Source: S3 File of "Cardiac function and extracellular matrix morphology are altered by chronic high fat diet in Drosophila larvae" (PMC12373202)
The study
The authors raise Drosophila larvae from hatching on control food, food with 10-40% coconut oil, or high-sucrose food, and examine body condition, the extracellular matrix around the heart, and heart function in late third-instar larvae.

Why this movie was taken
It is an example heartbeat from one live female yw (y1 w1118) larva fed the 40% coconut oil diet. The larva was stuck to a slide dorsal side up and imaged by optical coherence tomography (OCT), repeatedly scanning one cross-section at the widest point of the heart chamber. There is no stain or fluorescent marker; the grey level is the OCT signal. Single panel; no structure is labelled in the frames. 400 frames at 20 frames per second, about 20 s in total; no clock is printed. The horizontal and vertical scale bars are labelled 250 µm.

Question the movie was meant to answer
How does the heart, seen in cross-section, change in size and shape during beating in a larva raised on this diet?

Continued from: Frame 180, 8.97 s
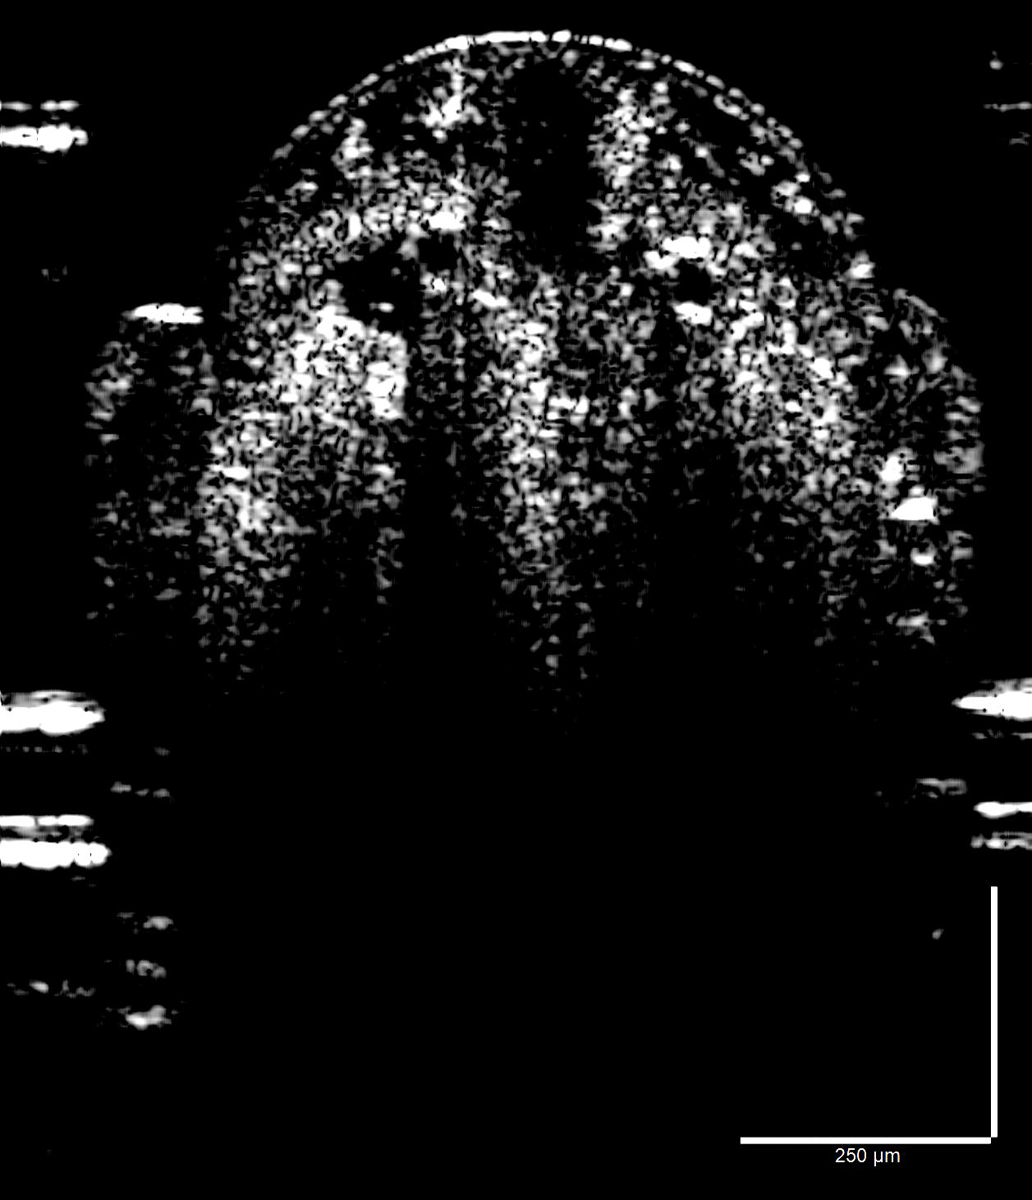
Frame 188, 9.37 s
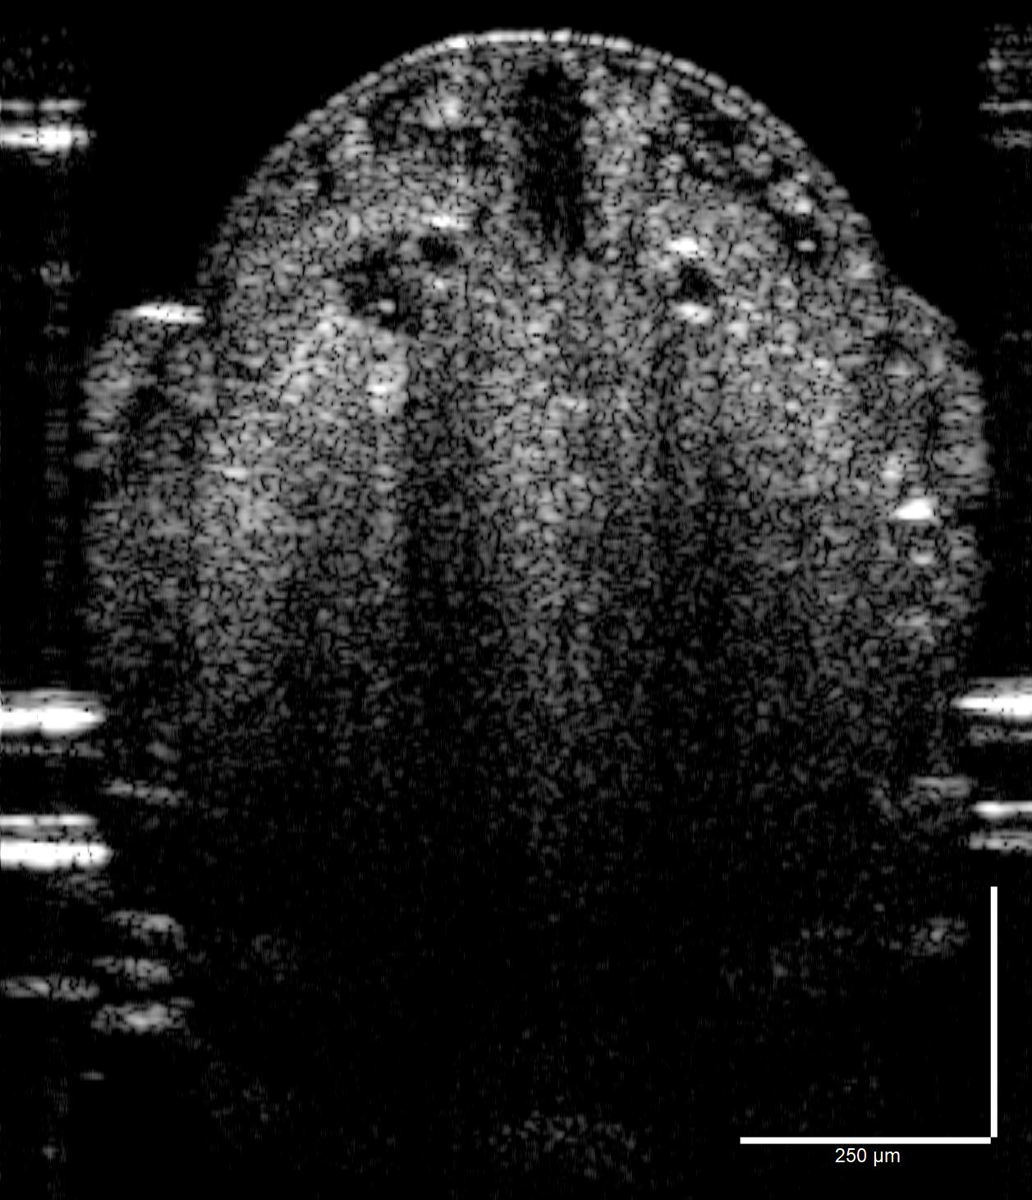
The heart finishes the contraction begun at 8.97 s, refills, and enters another systole. At 9.02 s the lumen is narrower and its floor a little shallower; it is smallest near 9.07 s and deepening again by 9.12 s at similar contrast. A whole-frame contrast drop then makes the size change to 9.17 s unreliable. Among the lower-contrast frames, the lumen is deepest and broad around 9.22 s, then narrows by roughly 15-30 µm and shallows by about 15-20 µm by 9.37 s, beneath a still cuticle. End-systole near 9.07 s comes about 0.4 s after the one near 8.67 s, so the pace is unchanged.

The dorsal trachea on one side agrees independently of the blurred lumen edge: its lower reflection is weak at 9.02 s, strong from 9.12 to 9.22 s, and faint again by 9.37 s. Contracting cardiomyocytes probably displace it through connecting tissue, then the alary muscles and matrix draw it back. The lumen remains open, so the stroke again appears partial.

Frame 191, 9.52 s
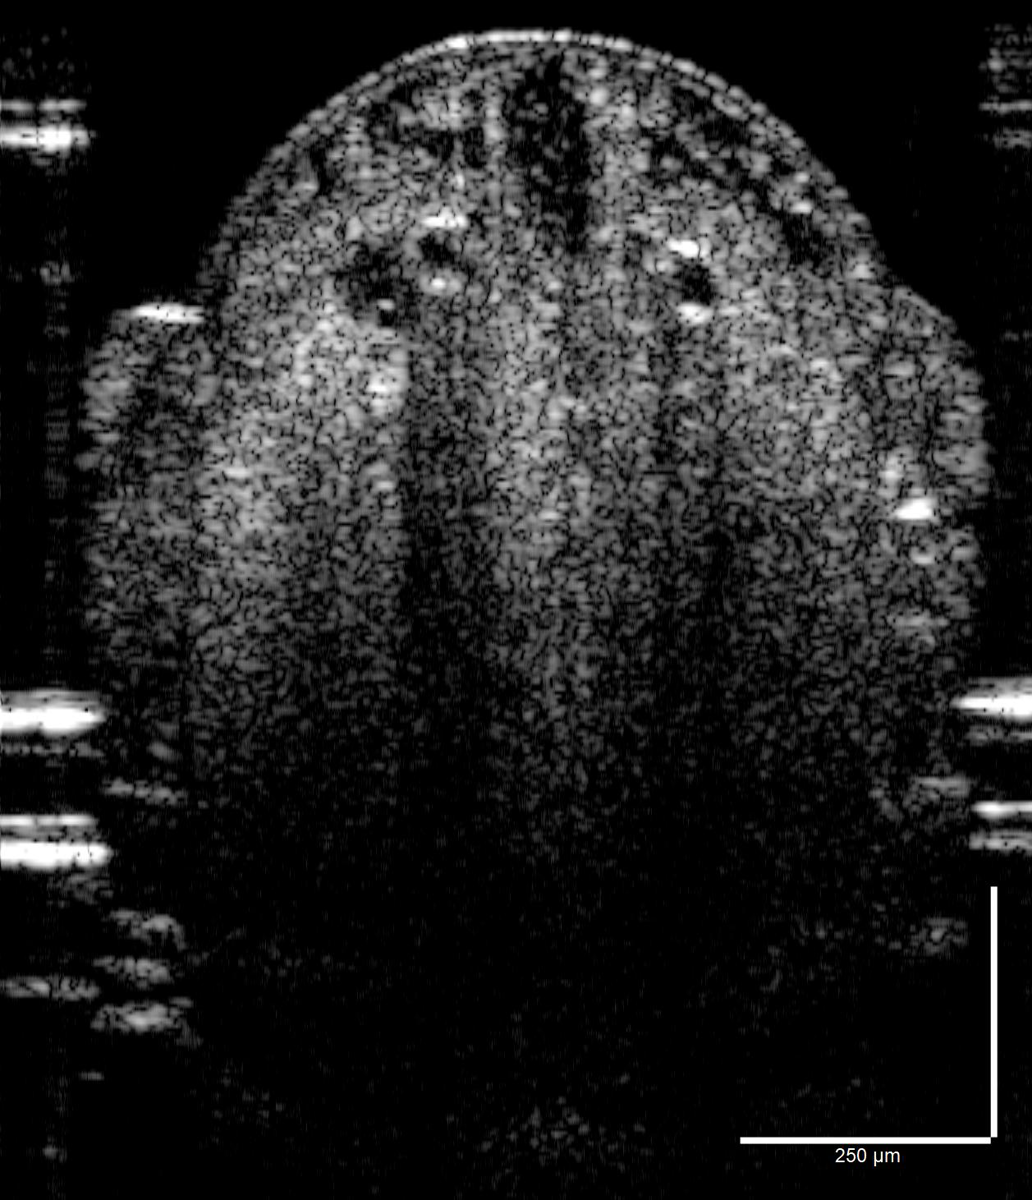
The heart completes one of its stronger contractions and begins to reopen. Its side walls keep drawing in until the lumen is narrowest, by about 10 µm, and shallowest around 9.42-9.47 s, with the floor lifted about 35 µm above its diastolic level. By 9.52 s the lumen has widened by roughly 15 µm, mainly in its upper part, while its deep end is still a slim, off-centre cleft. The cuticle stays still. Probably the cardiomyocytes have just begun to release tension, so the alary muscles and matrix part the side walls before the floor has dropped fully. This narrowest phase comes about 0.4 s after the one near 9.07 s, so the pace is unchanged.

The dorsal trachea on one side keeps only a weak lower reflection through systole and regains a strong one at 9.52 s. Beside the opposite trachea, a small midline-side reflection appears at 9.42-9.47 s and then fades; it needs to recur before it can be tied to the beat. Faint scatter inside the reopening lumen could be hemocytes or speckle.

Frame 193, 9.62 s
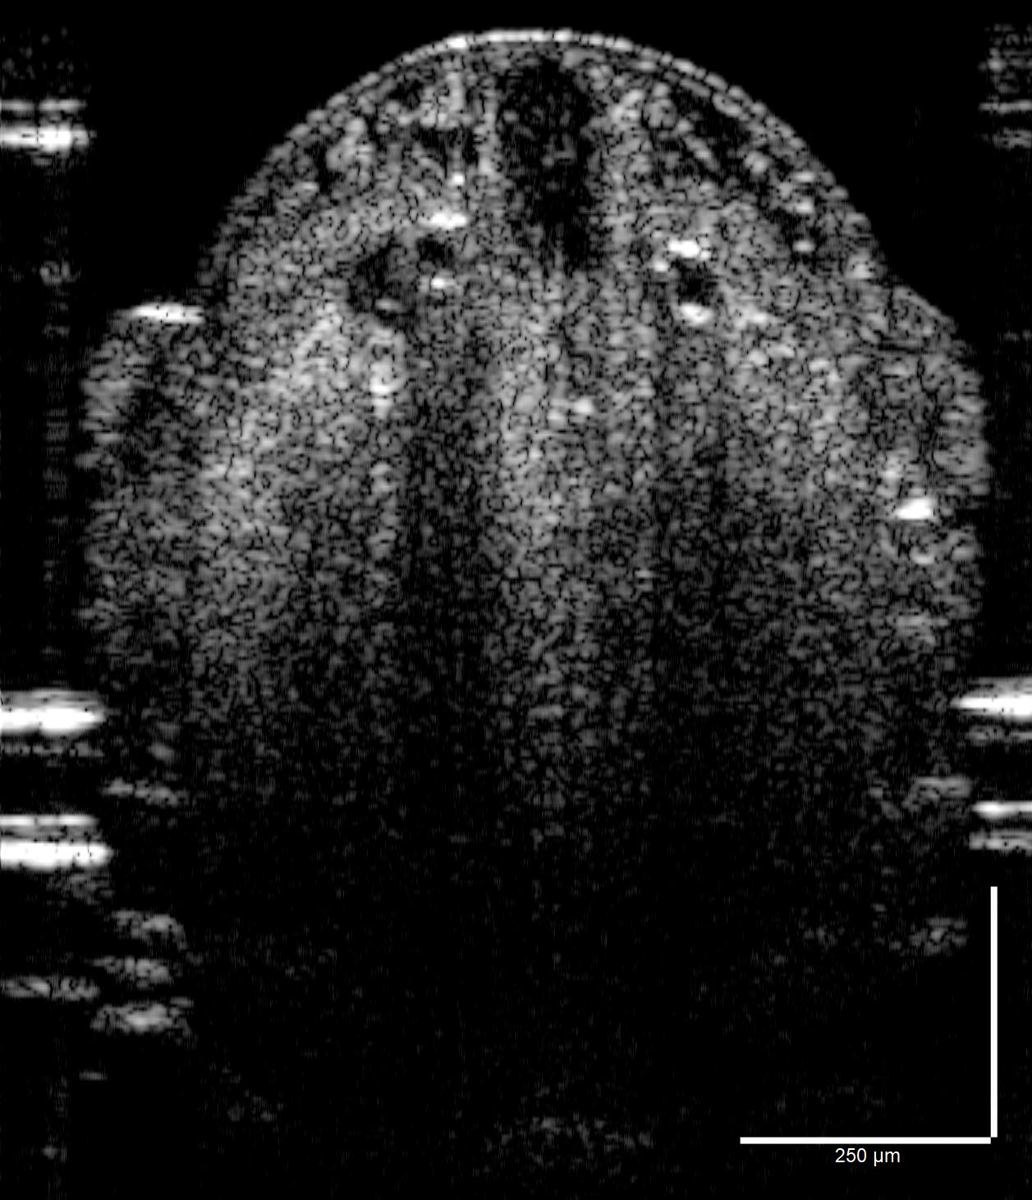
The heart continues relaxing and probably refills. Its lumen widens by roughly 15-25 µm and deepens by about 20-25 µm. Most of the depth returns by 9.57 s, while the width is still growing at 9.62 s. The slim cleft seen at 9.52 s broadens into the deep end of the chamber beneath a still cuticle. Probably cardiomyocyte tension falls quickly, letting the alary muscles and matrix recoil, so after this strong contraction the floor and side walls recover together and not strictly one after the other. This broad phase comes about 0.4 s after the one near 9.2 s, so the rhythm holds, though the next narrowing must confirm the peak.

The dorsal trachea on one side keeps its lower reflection while the chamber is open, as in previous beats. The small midline-side reflection at the opposite trachea returns at 9.57-9.62 s, during relaxation, although it also appeared in systole at 9.42-9.47 s, so that spot is not a dependable marker of phase.

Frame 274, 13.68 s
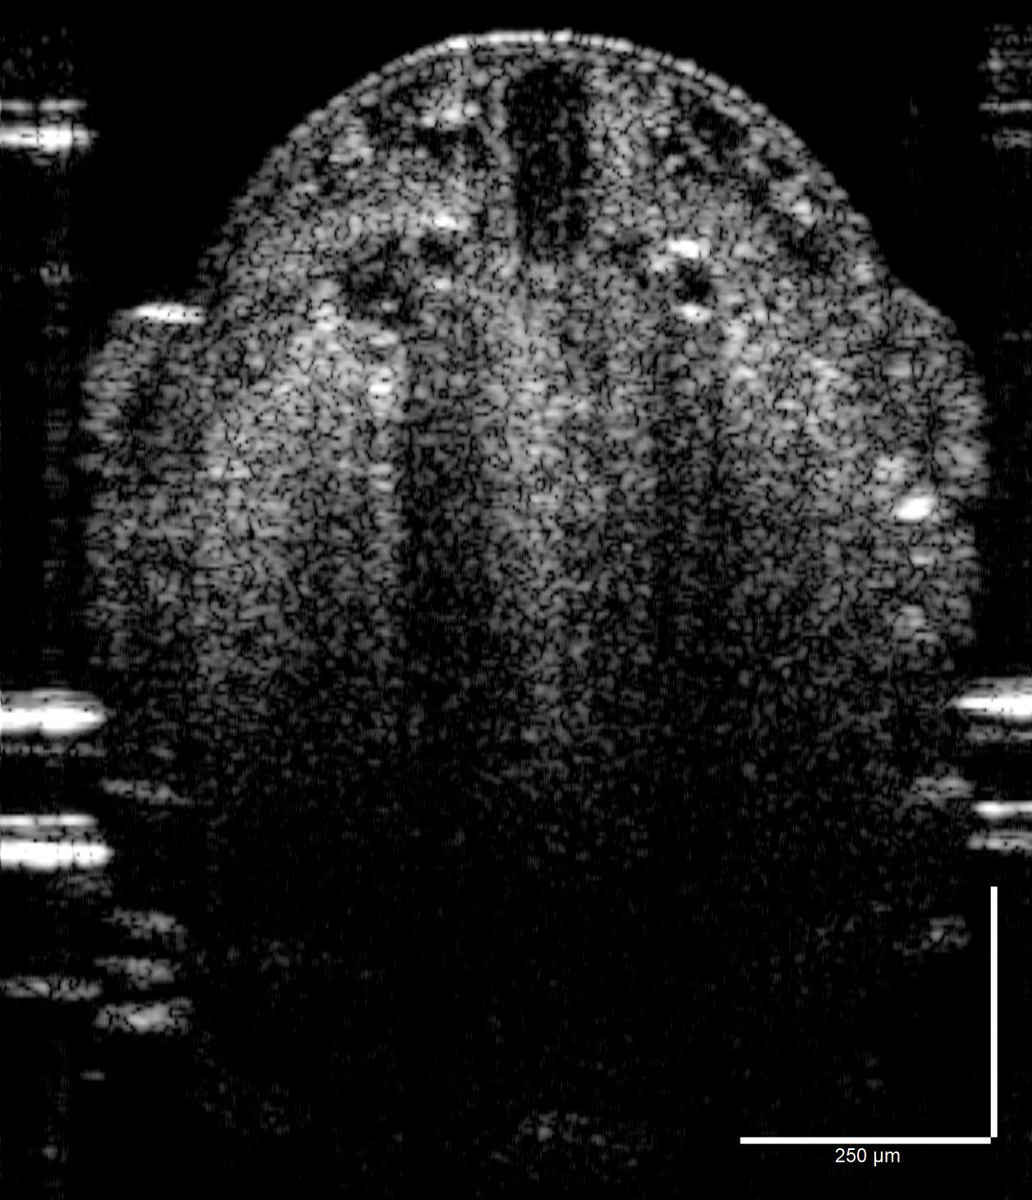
The heart keeps the same rhythm about four seconds and ten contractions later, with no visible sign of fatigue, dilation or arrest. Over this beat its lumen is fairly open at 13.28 s, narrows by 13.33 s, and is narrowest and shallowest at 13.38-13.43 s. It reopens to its fullest at 13.58-13.63 s, gaining roughly 20 µm in width and depth, slightly less wide than at 9.62 s, and narrows again by 13.68 s. The cycle therefore lasts about 0.4 s. Shortening takes about 0.1 s and opening about 0.2 s, probably because cardiomyocyte tension decays gradually while matrix and alary muscles draw the walls out.

The contractions of this interval again differ in strength, from one near 9.83 s that hardly lifts the floor to deeper ones like this. Here the walls and floor move out together by 13.48 s, so sides-first filling is not seen in every beat. Vertical scatter reappears inside the lumen at 13.38 s in the same fixed positions as before, so it is unlikely to be wall moving inward.

The dorsal trachea on one side again shows its strongest lower reflection during filling.

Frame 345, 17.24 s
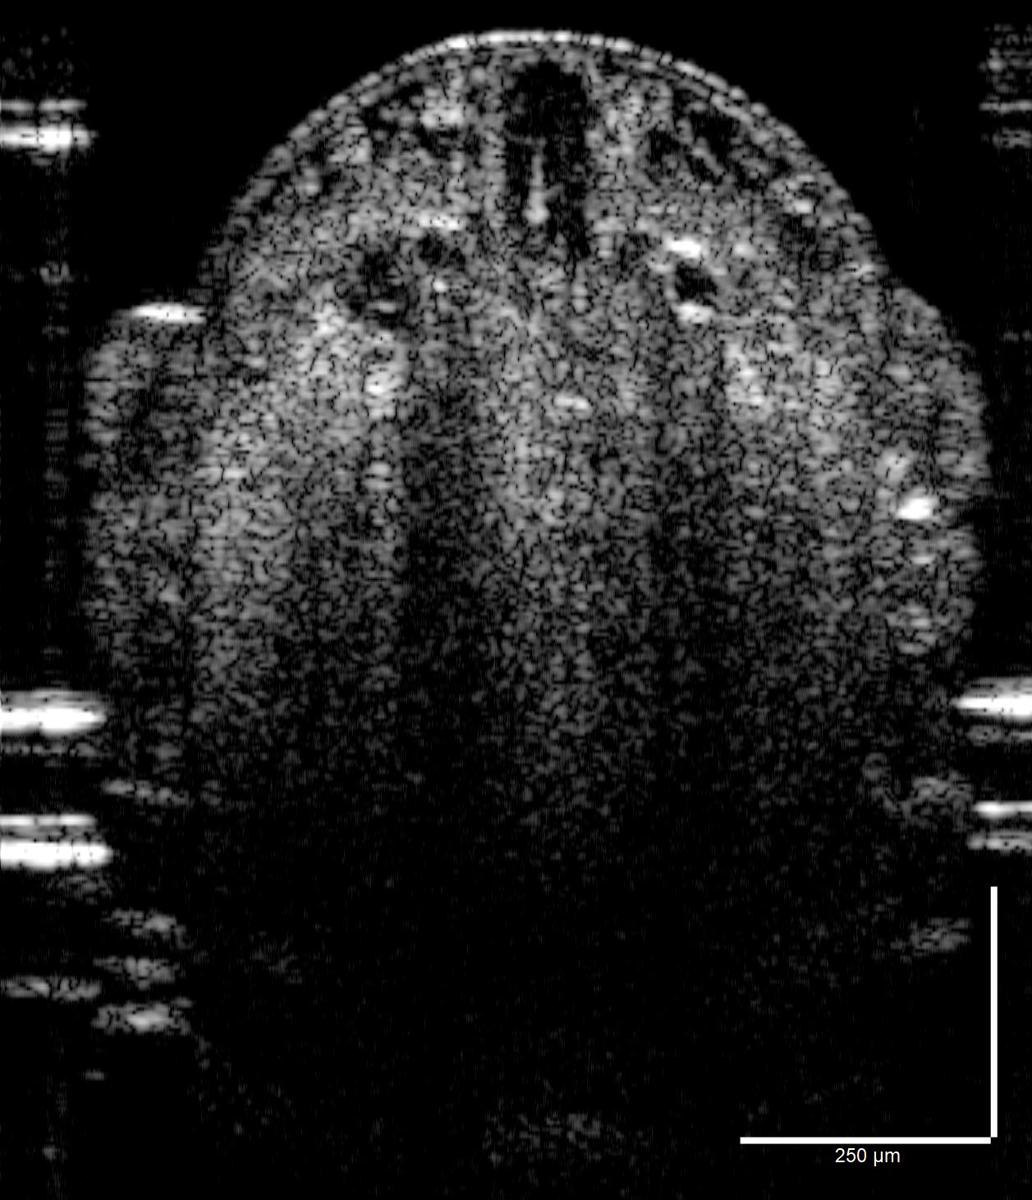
The heart still beats about 2.5 times per second with a partial stroke of varying strength. Its lumen is narrowest and shallowest around 16.94-16.99 s, in a weak contraction, gains roughly 20 µm in width and 15 µm in depth by 17.09-17.14 s, and starts contracting again by 17.24 s. Diastolic size matches that of earlier beats, so the chamber shows no progressive dilation or constriction.

A real scatterer now appears inside the lumen, again and again at nearly the same place to one side of its middle. It shows at 15.69 s, stays from about 15.99 to 16.29 s and from 16.54 to 16.89 s, and returns at 17.24 s as a streak about 75 µm long, brightest at its lower end, that splits the deep lumen into two dark channels. It is too strong for speckle. It is seen in systole and in diastole and hardly shifts while the side walls move, so it behaves less like cells carried by the flow than like something tethered that slips in and out of the scan plane. In the larval heart, paired ostial cells protrude into the lumen and act as inflow valves (PMC3003684); an ostial lip, a wall fold or hemocytes stuck to the wall are the main guesses.

The dorsal trachea on one side again loses its lower reflection in systole and regains it during filling, more strongly than in earlier beats.

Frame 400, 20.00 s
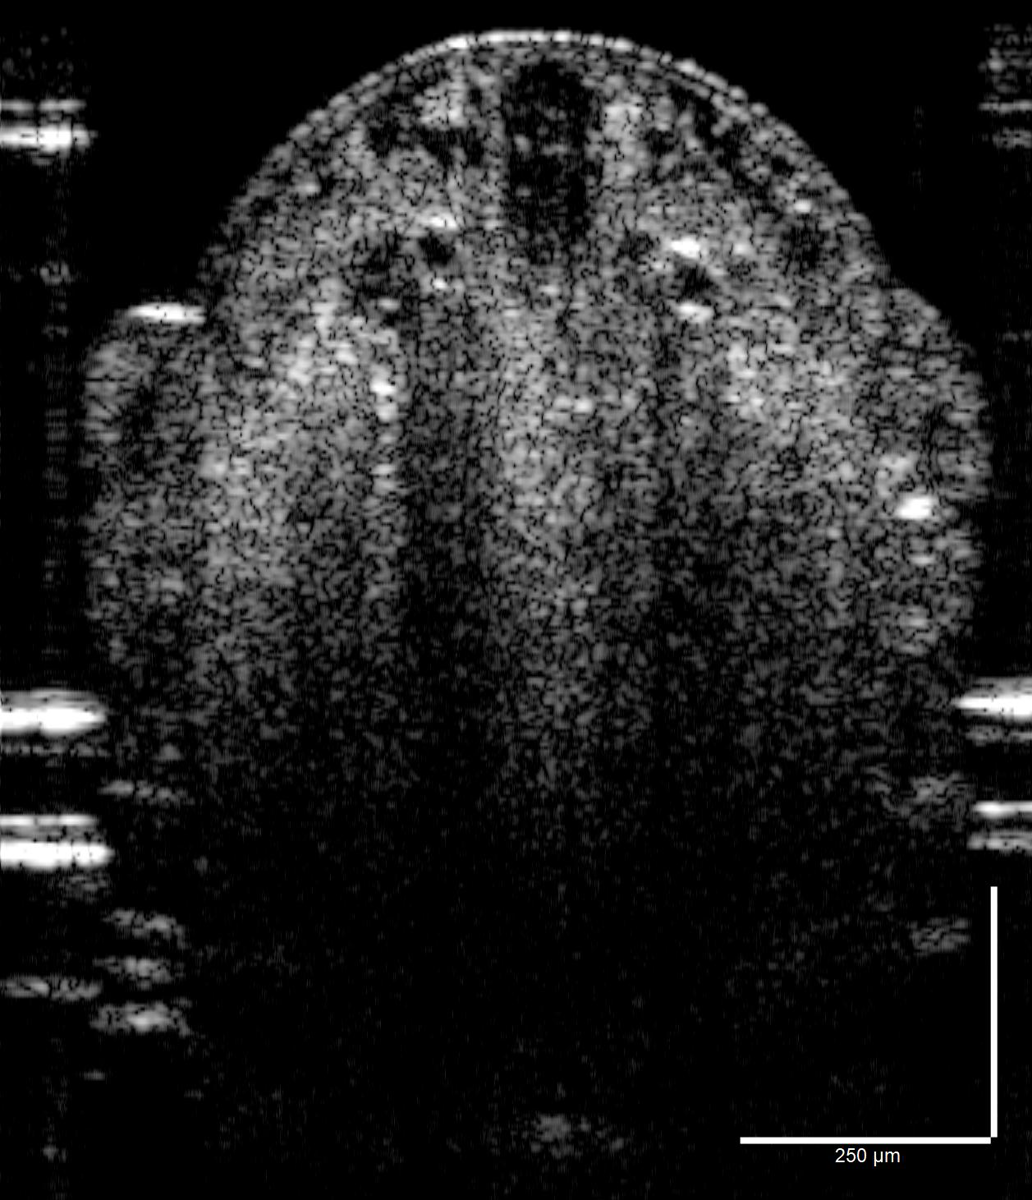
The heart completes seven more contractions and begins another, with its rhythm sustained to the end of the movie. The contraction near 17.40 s is one of the strongest. In the last full beat the lumen narrows from 19.60 s to a slim, off-centre opening at 19.70-19.75 s, then widens by roughly 25-30 µm and deepens by about 20 µm to its fullest at 19.90-19.95 s. By 20.00 s the side borders are drawing in again beneath a still cuticle, about 0.4 s after the same phase of the last beat. Most opening takes about 0.1 s, probably as cardiomyocytes release tension and alary muscles and matrix pull the walls out.

The bright streak inside the lumen comes back at 17.50 s and then stays from about 17.75 to 18.35 s, through both systole and diastole and at the same position. It is faint near 18.7-18.8 s and absent from the last beats. Holding its place through more than a whole beat favours a tethered structure, such as an ostial lip or wall fold, or cells stuck to the wall, over passing hemocytes; it probably leaves when the heart shifts slightly through the scan plane.

The dorsal trachea on one side again shows its strongest lower reflection during filling.

The heart in this larva beats regularly with partial, mainly side-to-side narrowing of uneven strength and no progressive dilation; whether diet limits that stroke needs a comparison across many larvae.

